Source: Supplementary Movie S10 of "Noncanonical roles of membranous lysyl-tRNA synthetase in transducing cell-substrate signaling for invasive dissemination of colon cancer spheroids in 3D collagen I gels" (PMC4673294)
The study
The authors compare HCT116 human colon cancer cells with normal, raised or shRNA-suppressed KRS, in collagen gels and on laminin, and test how KRS relates to adhesion signalling and cell movement.

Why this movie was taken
It is one of a pair following ERK1/2 activity in single living cells. Cells on a laminin-coated glass-base dish (2D) were transfected with a FRET-based ERK biosensor and imaged on a Nikon Ti-E inverted microscope. Activity was measured as the FRET/CFP ratio. By file order this should be the parental, KRS-expressing line; the other movie, S11, shows KRS-suppressed clone shKRS2-1, and a mix-up between the two cannot be excluded. The colours appear to code the biosensor signal, but no colour key is given. Single panel, no label, clock or scale bar. The frame interval is unclear (the legend says "every minute for 30 sec"); total duration is not stated.

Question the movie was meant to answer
What is the level of the ERK biosensor signal in these cells on laminin, and does it change over time?

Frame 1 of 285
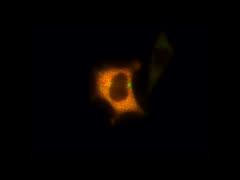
An HCT116 colon cancer cell is spread on laminin, carrying a sensor that ERK can phosphorylate. Laminin engages integrins at the cell base, and these signal through FAK/Src and Ras–Raf–MEK to ERK, which promotes adhesion turnover, protrusion and migration. HCT116 cells also carry mutant KRAS, so this pathway has some drive without adhesion. In other work, KRS moves from its translation role in the cytosol to the membrane, where it stabilises the 67-kDa laminin receptor; the experiment asks whether KRS level sets ERK output on laminin. In sensors of this type, phosphorylation folds the probe and raises FRET/CFP, a balance between ERK and phosphatases.

The main cell is well attached, its concave edges strung between pointed corners and short processes, as expected of a contractile cell held at discrete adhesions. The sensor fills the cytoplasm but is sparse in the nucleus, so the readout is mainly cytoplasmic ERK activity, probably because the probe is export-tagged or too large to enter. The signal is fairly uniform, apart from a small spot beside the nucleus with a different value, perhaps aggregated or vesicle-trapped probe. A spindle-shaped neighbour expresses little sensor and displays a different value, less reliable at that level. Without a key, one frame cannot say whether activity is high.

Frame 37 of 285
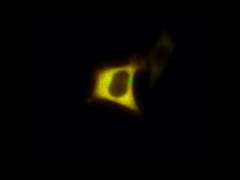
The cell's cytoplasmic ERK readout drifts steadily in one direction while the cell remodels its adhesions. The sensor value shifts through the whole cytoplasm roughly in step, and the spot beside the nucleus shifts the same way. A cell-wide change fits a soluble probe averaging the ERK–phosphatase balance, rather than signalling confined to one adhesion. If the display follows the usual convention, the shift is toward lower FRET/CFP, so ERK activity may be falling. Acceptor bleaching would give a similar smooth drift; the neighbour changes little, but it is too dim to exclude this.

Meanwhile the cell withdraws its short lower process early on, and the two remaining corners become joined by one smooth concave edge, probably as an adhesion released and actomyosin tension pulled the margin straight. The protrusion facing the neighbour broadens and frays into a ruffle-like edge, so the cell stays motile as the readout changes.

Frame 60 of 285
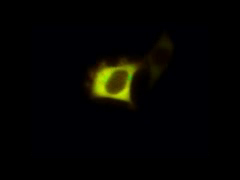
The cell is repolarising away from its neighbour: it releases its lower adhesions while pushing out new membrane along its upper and far sides. The long corner below the nucleus shortens mostly in one quick step midway, then more slowly, leaving a faint thread like a retraction fibre. That fits stored actomyosin tension pulling the tail in once its adhesion gives way. The small process at the opposite lower corner also withdraws. Small, ragged ruffles then appear along the free margins, probably driven by Arp2/3 actin assembly, as the protrusion facing the neighbour thins. The nucleus tilts and shifts slightly with the body.

The cytoplasmic ERK readout keeps drifting the same way, mostly early, then nearly levels off. This could be kinase and phosphatase approaching a new balance, but bleaching can also slow with time. The ruffles look less shifted, though probe is too sparse there to infer local ERK activity. Protrusion continues despite the drift, so any fall in ERK has not stopped motility.

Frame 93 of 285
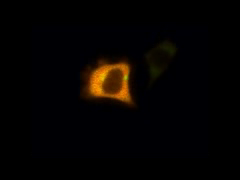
The cell's cytoplasmic ERK readout reverses: within about the first half of the interval it climbs back through its whole earlier drift, holds, then eases back slightly. Under the usual display convention, this is a rise in FRET/CFP, so ERK activity probably surged, and the rise is much faster than the drift it undoes. Acceptor bleaching, which I raised for the earlier drift, cannot produce this reversal, and the neighbour does not share it, which argues against a lamp or detector change, though it is dim. ERK pulses are known in other epithelial cells, where new protrusions can trigger them through Ras, PI3K and adhesion (PMC6220176). The ruffles that spread just before this rise would fit that order, but one case does not show cause. The perinuclear spot shifts too but stays distinct.

While the readout rises, the cell withdraws its protrusion facing the neighbour, and during the hold it pulls that side into a nearly straight margin as the body and nucleus move away. The lower corner remains anchored and draws out into a tail, while thin membrane persists on the far side. ERK can promote adhesion turnover, but this coincidence does not show that it triggered the withdrawal. The neighbour broadens as the gap opens.

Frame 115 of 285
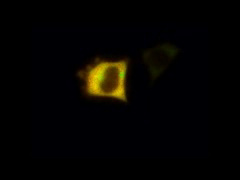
The cell's cytoplasmic ERK readout falls back from its swing: it shifts progressively through the whole cytoplasm in its original direction, so under the usual convention FRET/CFP is declining. The decline is slower than the rise. Rise and decline together look like a pulse, probably ending as feedback damps the Raf–MEK input and phosphatases reset ERK and the probe. Bleaching could add to this decline, though not to the rise before it. A second patch, cupped against the nucleus on the side away from the neighbour, becomes more distinct. It may be a Golgi- or centrosome-rich area where probe or background differs, so I would not read it as local ERK inactivity.

The cell meanwhile moves away from its neighbour: its tail shortens, mostly in one step late in the interval, as the rear margin and nucleus advance, while the thin membrane ahead breaks into small, separate protrusions. Rear release thus continues as the readout falls, weakening any simple link between peak ERK activity and detachment. The neighbour spreads its near side without a comparable signal change.

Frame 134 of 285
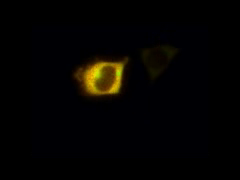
The cell's cytoplasmic ERK readout reaches a trough and turns up again, so ERK is probably entering a second pulse. The sensor first keeps drifting in the direction of lower FRET/CFP (usual convention), though not as far as before the first rise, then reverses across the cytoplasm in the last third or so of the interval. Bleaching cannot explain this second reversal, and the dim neighbour does not share it. Repeated swings fit a Raf–MEK–ERK pathway that re-fires as negative feedback relaxes, perhaps with fresh adhesion input.

The tail's last anchor lets go just as the readout turns: after shortening slowly, it snaps into the body and leaves a blunt corner. Detachment and rising ERK are too close in time to say which leads, if either does. The opposite rear corner trails a thin process, perhaps still adherent. The separate leading protrusions give way to one larger ruffle, which grows shortly before the upturn, as ruffles also did before the first rise. The nucleus moves forward, notched around the perinuclear patch, which would fit a Golgi–centrosome region facing the front. The patch turns with the cytoplasm but from a lower value, as a fixed local offset would.

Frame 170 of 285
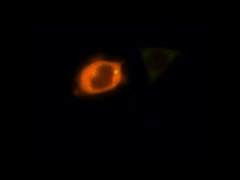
The cell carries its second probable ERK pulse up to a sustained high. Under the usual convention, cytoplasmic FRET/CFP climbs sharply early in the interval, beyond the first pulse's high, then stays nearly level to the end. The plateau could mean that ERK and phosphatases are balanced at high phosphorylation. However, the cytoplasm also becomes unusually even and the Golgi-side patch largely blends into it, as a probe or display scale near its ceiling would give, so the true height and flatness of this high are uncertain. The compact spot shifts too but remains distinct. The dim neighbour again shows no matching rise, and drifts slightly the other way.

As the readout rises, the cell loses its blunt rear corner and becomes more oval, probably because adhesion there has gone and cortical tension smooths the margin. The thin rear process shortens while the former leading ruffle collapses, and a small protrusion forms at the lower front, with ruffles appearing later elsewhere. Protrusion therefore relocates during the plateau rather than stopping. The nucleus tilts and becomes more deeply notched around the patch, perhaps under cytoskeletal force.

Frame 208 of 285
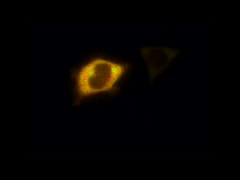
The cell leaves its high ERK plateau, so the second probable pulse is now ending. Under the usual convention, cytoplasmic FRET/CFP holds briefly, then declines steadily to the end of the interval, much as after the first pulse. This repeat fits delayed negative feedback and phosphatases reversing probe phosphorylation. Bleaching could add to the fall. The dim neighbour drifts the opposite way, toward higher values, so a shared lamp or detector change is unlikely, although its weak signal is a poor guide to its own ERK. The Golgi-side patch and compact spot become distinct again, at lower values than most of the cytoplasm. A fixed offset from local background or probe state is likelier than local ERK inactivation.

As the readout falls, the cell changes from oval to angular. It draws a pointed corner toward the neighbour, straightens the margin below it, and regrows a thin process at the lower front after the earlier protrusion there fades. New adhesions under contractile tension would produce this shape. Thin membrane spreads again around the cell while the signal is still falling, so spreading alone does not start a rise. The notched nucleus shifts slightly forward and turns more upright.

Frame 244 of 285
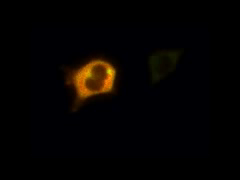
The cell starts a third probable ERK pulse. Under the usual convention, cytoplasmic FRET/CFP keeps falling to a trough about a third of the way through, the shallowest so far, then climbs until near the end, regaining only about half of the preceding fall. A third rise supports recurrent Raf–MEK–ERK firing as feedback relaxes. The dim neighbour now drifts back toward lower values, again opposite to this cell, which argues against a shared lamp or detector change; each cell may have its own ERK timing. The patch and compact spot rise too but stay offset, as expected from local background or altered probe state.

As the readout turns, the cell withdraws its pointed corner facing the neighbour, rounding the rear, while its lower front process lengthens and thin membrane spreads on the far side. Rear withdrawal has now accompanied all three rises, so ERK-linked adhesion turnover looks more plausible, although release also continued during an earlier decline. The nucleus becomes almost bilobed around the patch, probably under cytoskeletal force. The neighbour also pulls back, widening the gap.

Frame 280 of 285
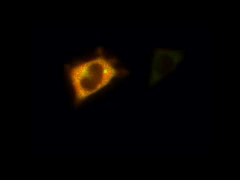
The cell's third probable ERK pulse is small: under the usual convention, cytoplasmic FRET/CFP stays high for about the first third of the interval, declines modestly until about three-quarters through, then climbs again and regains most of that loss by the end. The late rise probably starts a fourth cycle, though it is still incomplete. The dip is much shallower than the earlier ones, so feedback and phosphatases probably curbed ERK only weakly before the Raf–MEK input returned.

While the readout is still high, before most of the decline, the cell starts giving up its lower corner on the neighbour's side, leaving a straighter underside. This again weakens the link I drew between rising ERK and release. It then pushes a thin protrusion toward the neighbour and another from its upper margin as the readout falls, while the lower front process shortens and broadens. Both grow before the signal turns up, as ruffles did before the first two rises, although an earlier spread came during a steady decline. The body sharpens behind the new protrusion, suggesting fresh adhesion under tension and partial reversal of polarity. The previous decline also brought a corner toward the neighbour, but two cases do not establish a rule. The nucleus tilts but keeps its notch around the patch.

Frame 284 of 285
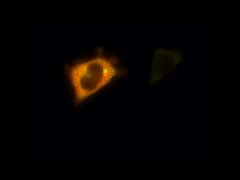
The cell's cytoplasmic ERK readout continues the rise that began in the last interval. Under the usual convention, FRET/CFP climbs across the cytoplasm to slightly above its third high, and the Golgi-side patch blends in a little more, while the dim neighbour barely changes. This cell-wide shift runs opposite to acceptor bleaching and is probably ERK re-firing as feedback relaxes, but the record ends before its height or duration can be seen.

The cell's outline barely changes: it keeps its thin protrusions toward the neighbour and from the upper margin, its lower corner and its notched nucleus. Adhesions and contractile tension are probably near balance over these few frames, so the signal can move without a visible change in shape.

Across the movie, this cell's ERK readout on laminin fluctuates in repeated probable pulses. Thin membrane spread shortly before three of the four rises but also during a decline, and release occurred with both rising and falling signal, so neither is tied firmly to ERK. One cell without a key or KRS comparison cannot show that KRS drives the pulses.

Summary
Laminin-bound integrins, together with mutant KRAS, can drive Raf–MEK–ERK in this HCT116 cell, while feedback and phosphatases oppose it. The cytoplasmic biosensor reports that balance. Assuming the usual convention (no key is given), FRET/CFP drifts down over frames 1–60, rises to a high near 82, and falls through 115 to a trough near 128. It then climbs to a plateau at about 150–170, declines to about 220, and rises a third time to about 244–256. After a shallow dip near 271 it is rising again when the record ends. These are three probable ERK pulses and the start of a fourth. The first two rise faster than they fall, and each trough is shallower than the last.

Meanwhile the cell remodels its adhesions and crawls away from its neighbour, its nucleus moving by more than its own width. It releases lower corners by frame 60, loses its tail by 134, and rounds its rear by 244. By 280 it extends a protrusion back toward the neighbour. Protrusion and release occur during both rising and falling signal.

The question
Largely answered for change, only relatively for level. Frames 1, 93, 244 and 284 show similar, probably higher values, while frames 60 and 128 are clearly shifted. The shift spans the cytoplasm and reverses repeatedly, so progressive bleaching cannot explain it. The dim neighbour does not follow and often drifts the other way, although its weak signal is a poor control. The second plateau may be flattened by the display ceiling.

The companion movie, by file order the KRS-suppressed clone, appears to use the same display scale. Its cell stays in a separate range that never overlaps this one, lower under the usual convention. It drifts slowly down and partly recovers without repeated pulses, and it moves about a fifth as far. That fits a higher level in this cell, but the scale, the direction and the identities of the two movies are unconfirmed, and one cell each cannot show that KRS maintains ERK activity.

The file holds 121 distinct images, repeated to fill 285 frames, so the three highs are about 35 images apart. That would be roughly 35 minutes at one image per minute, but the interval is not known.

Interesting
1. ERK appears to pulse despite mutant KRAS (frames 82, 163, 248). In other work, mutant KRAS raised resting ERK only moderately in fibroblasts (PMC7569415), and EGFR drives ERK pulses in intestinal epithelium (PMC5988836). Moderately sure of the fluctuation, less of the cause. Test with a phosphorylation-dead sensor, then MEK, EGFR or FAK inhibitors, in many cells with known timing.

2. Thin membrane spreads shortly before three of the four upturns (from about frames 47, 119 and 258). In other cell lines protrusions trigger ERK pulses (PMC6220176). A spread at frames 178–196 came while the signal fell, so this is only suggestive. Test by triggering protrusions optogenetically, with and without Arp2/3 or PI3K inhibition.

3. The nucleus becomes notched, almost bilobed, around a patch facing the direction of travel (frames 134–284). A centrosome–Golgi region may be pressing on it through microtubules or actomyosin. Sure of the notch, unsure of the patch's identity. Test with centrosome, Golgi and lamin markers, plus nocodazole or blebbistatin.

4. A compact spot beside the nucleus keeps a lower apparent ratio throughout, yet shifts with the cytoplasm. It could be probe in lysosomes, where acid quenches the acceptor more than CFP. This is speculative. Test with LysoTracker and bafilomycin.

